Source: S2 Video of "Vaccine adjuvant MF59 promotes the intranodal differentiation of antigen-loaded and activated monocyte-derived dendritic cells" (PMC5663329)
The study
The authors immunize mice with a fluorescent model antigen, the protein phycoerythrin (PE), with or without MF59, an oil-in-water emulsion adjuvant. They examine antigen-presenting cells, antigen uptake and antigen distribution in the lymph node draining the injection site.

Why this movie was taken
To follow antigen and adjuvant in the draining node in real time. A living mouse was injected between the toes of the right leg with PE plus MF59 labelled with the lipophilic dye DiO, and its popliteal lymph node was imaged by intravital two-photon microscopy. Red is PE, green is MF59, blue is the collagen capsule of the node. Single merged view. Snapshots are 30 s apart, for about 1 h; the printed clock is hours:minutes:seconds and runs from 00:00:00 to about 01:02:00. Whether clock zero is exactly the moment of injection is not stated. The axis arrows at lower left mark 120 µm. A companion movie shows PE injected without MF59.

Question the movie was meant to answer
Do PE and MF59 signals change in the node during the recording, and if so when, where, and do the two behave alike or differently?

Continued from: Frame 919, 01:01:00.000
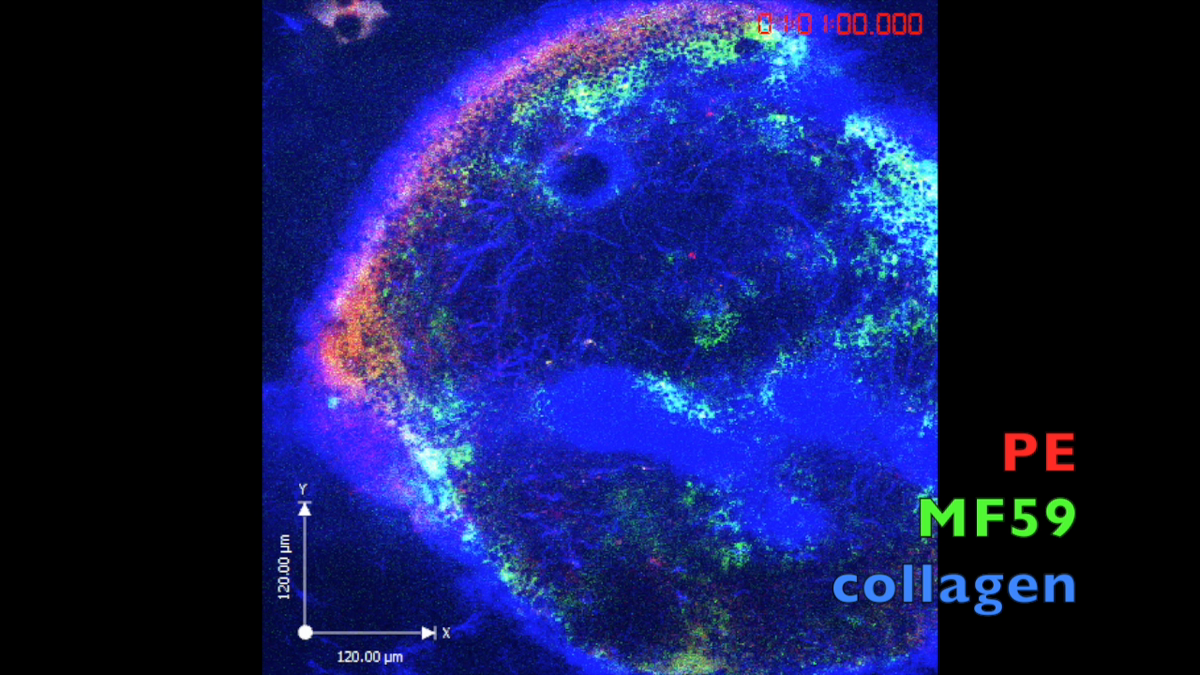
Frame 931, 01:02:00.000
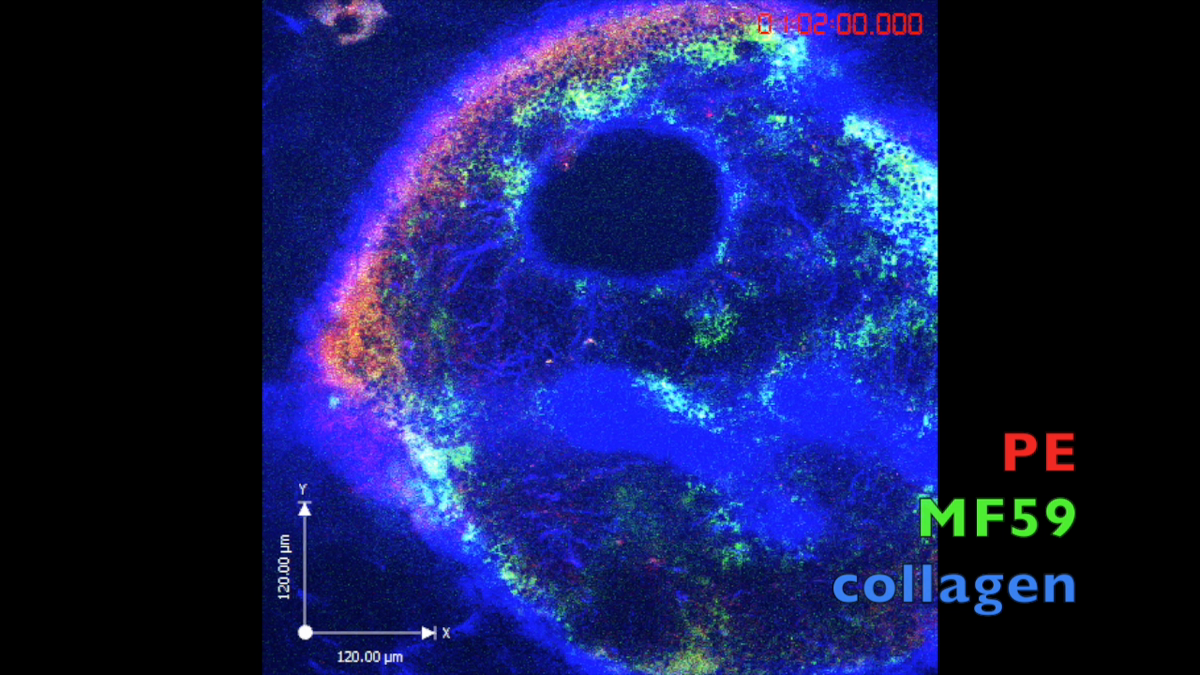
The node keeps both tracers where they were while the pocket beneath its capsule reopens, from about 45 to 170 µm wide within a minute. The central collagen, the lacy MF59 cluster and the far-edge honeycomb hardly move, so this is not a refocus like those before. The pocket probably deepens locally, pressed in by trapped fluid or a bubble outside the capsule, although a nearly flat floor could also widen with a few micrometres of drift. The tissue and PE-channel body at its site vanish while nearby strands stay put, so they were probably pushed below the section. My use of cavity width as a depth gauge was therefore unsafe.

MF59 fragments now line the collagen wall on its node side, as in a dented subcapsular sinus, and suggest exposed or displaced adjuvant, not new uptake. The PE-channel patch on the wall returns faintly.

Overall, both tracers were present by the one-minute snapshot. MF59 then built up in patches near capsule and collagen, quickly at first and little after about 33 minutes. PE built up beneath the capsule without clear inward spread, and later receded at the corner.

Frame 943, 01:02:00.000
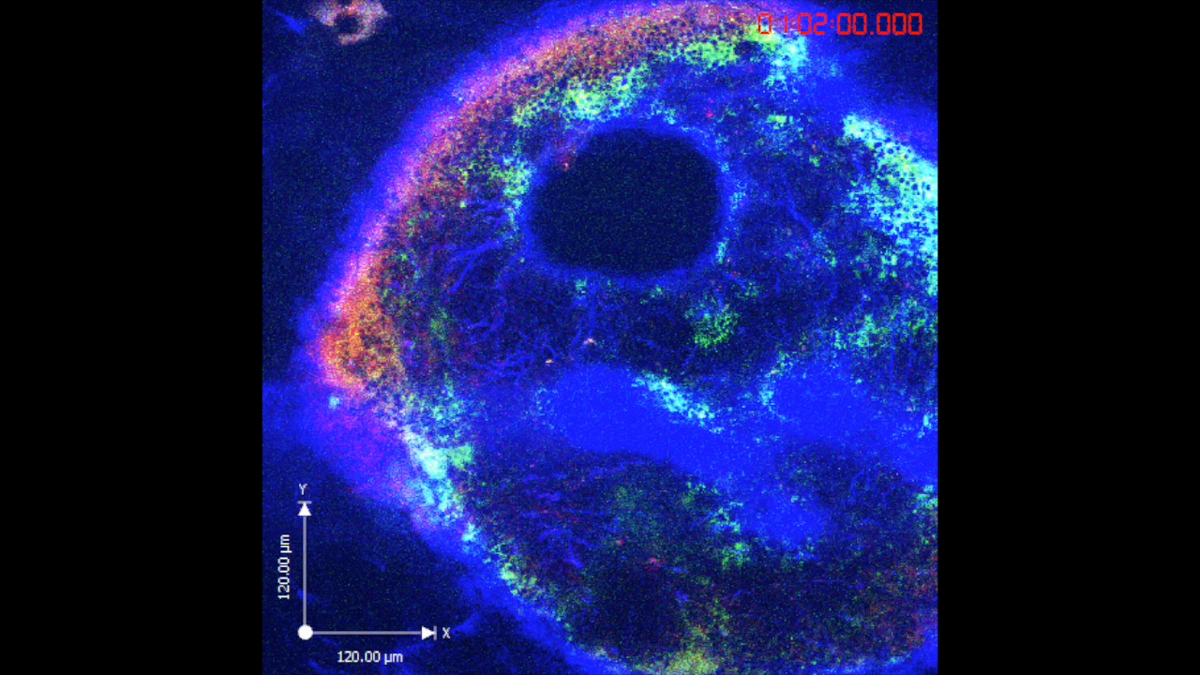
The node has not changed, because no biological time passes: the clock stays at 01:02:00 and the final snapshot is held while the channel legend fades. The MF59 fringe and diffuse PE uncovered beside the far inner collagen were already there behind the lettering, so they are not new arrivals. With no further snapshot, the reopened pocket remains unexplained; a real dent and a small focal drift are both still possible.

The first minute of the recording need not be the first minute after injection. The companion movie of PE alone, described as taken 15 minutes from injection, also opens with an empty node and shows PE in the subcapsular sinus at its next snapshot.

The final state still shows the two tracers partly separated, with PE mainly beneath the capsule and MF59 in patches near collagen, around unlabelled lymphocyte-sized gaps. That fits early lymph delivery followed by local retention, probably by macrophages. Without a cell marker, however, the movie cannot show uptake, nor can it alone show whether MF59 alters where PE goes. The companion cannot settle that either, since it follows another node for only about four minutes.

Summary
The popliteal node filters lymph from the foot, so small tracers can reach it without being carried by cells. At 00:00 it holds almost no PE or MF59; at 01:00 both are present, but in a different section, so their arrival cannot be timed. From 1 to 4 minutes diffuse PE partly fades while MF59 clusters persist.

Slow MF59 rises that end abruptly at 12, 17, 24, 33, 46 and 60 minutes follow the collagen and probably reflect focal drift and refocusing. The sections just after these jumps resemble each other, so they can be compared. Across them MF59 covers about 4% of the field at 12 minutes, 6% at 18, 7% at 24 and nearly 8% at 33, then stays near 8% to 62. The node therefore probably trapped MF59 for about half an hour and then mainly held it. PE strengthens beneath the capsule up to about 24-33 minutes; later its bright area at the pointed corner shrinks by roughly 30%, while MF59 there persists. Sessile macrophages could hold MF59, but no marker shows this. A pocket beneath the capsule nearly closes by 59-60 minutes and reopens by 62.

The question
Largely yes for the signals, not for the cells. Both are nearly absent at 00:00, present at 01:00 and then increase. They differ in place: PE stays at the corner and in a band beneath the capsule, without clear inward spread, whereas MF59 extends further inward in discrete patches. They overlap near the capsule, where spectral overlap may contribute. They also differ late: PE recedes at the corner, by washout or bleaching, and MF59 does not. Section matches are close but not exact, and the PE band varies by about 15% between neighbouring snapshots, so small changes should not be read. Injection time, cellular uptake and MF59's effect on PE cannot be read from this movie. The companion movie of PE alone also shows PE filling the subcapsular sinus, but for only about four minutes in another node.

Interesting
1. MF59 lies deeper than most PE and outlines gaps of about 5-8 µm, although its droplets are larger than PE. Selective capture could explain this: in other mouse nodes a dye-labelled MF59 mimic was mainly in medullary macrophages by 2 hours [PMC7314549], and PE, too large for conduits, was not taken up by interfollicular macrophages that captured another protein [PMC4574315]. DiO leaving the oil for membranes is an alternative. The pattern is clear, its cause uncertain. Label the oil and dye separately, and add macrophage (CD169, F4/80, SIGN-R1) and B-cell markers.

2. A lacy MF59 cluster, about 45 µm wide, is visible from 2 minutes and sharpens near the same strands after each refocus to the end. It may be one branched phagocyte or a small group. I am fairly sure it is sessile, unsure of its identity. Image it in depth with macrophage and dendritic-cell reporters.

3. The pocket narrows from about 225 µm after the 33-minute jump to 30 µm by 59 minutes, then reopens to 170 µm, while nearby strands barely move in the last minute. A capsular dent under changing pressure, or a shallow floor grazed by drift, would fit. My confidence is low. Use repeated image stacks with a vessel dye and a fluid tracer outside the capsule.

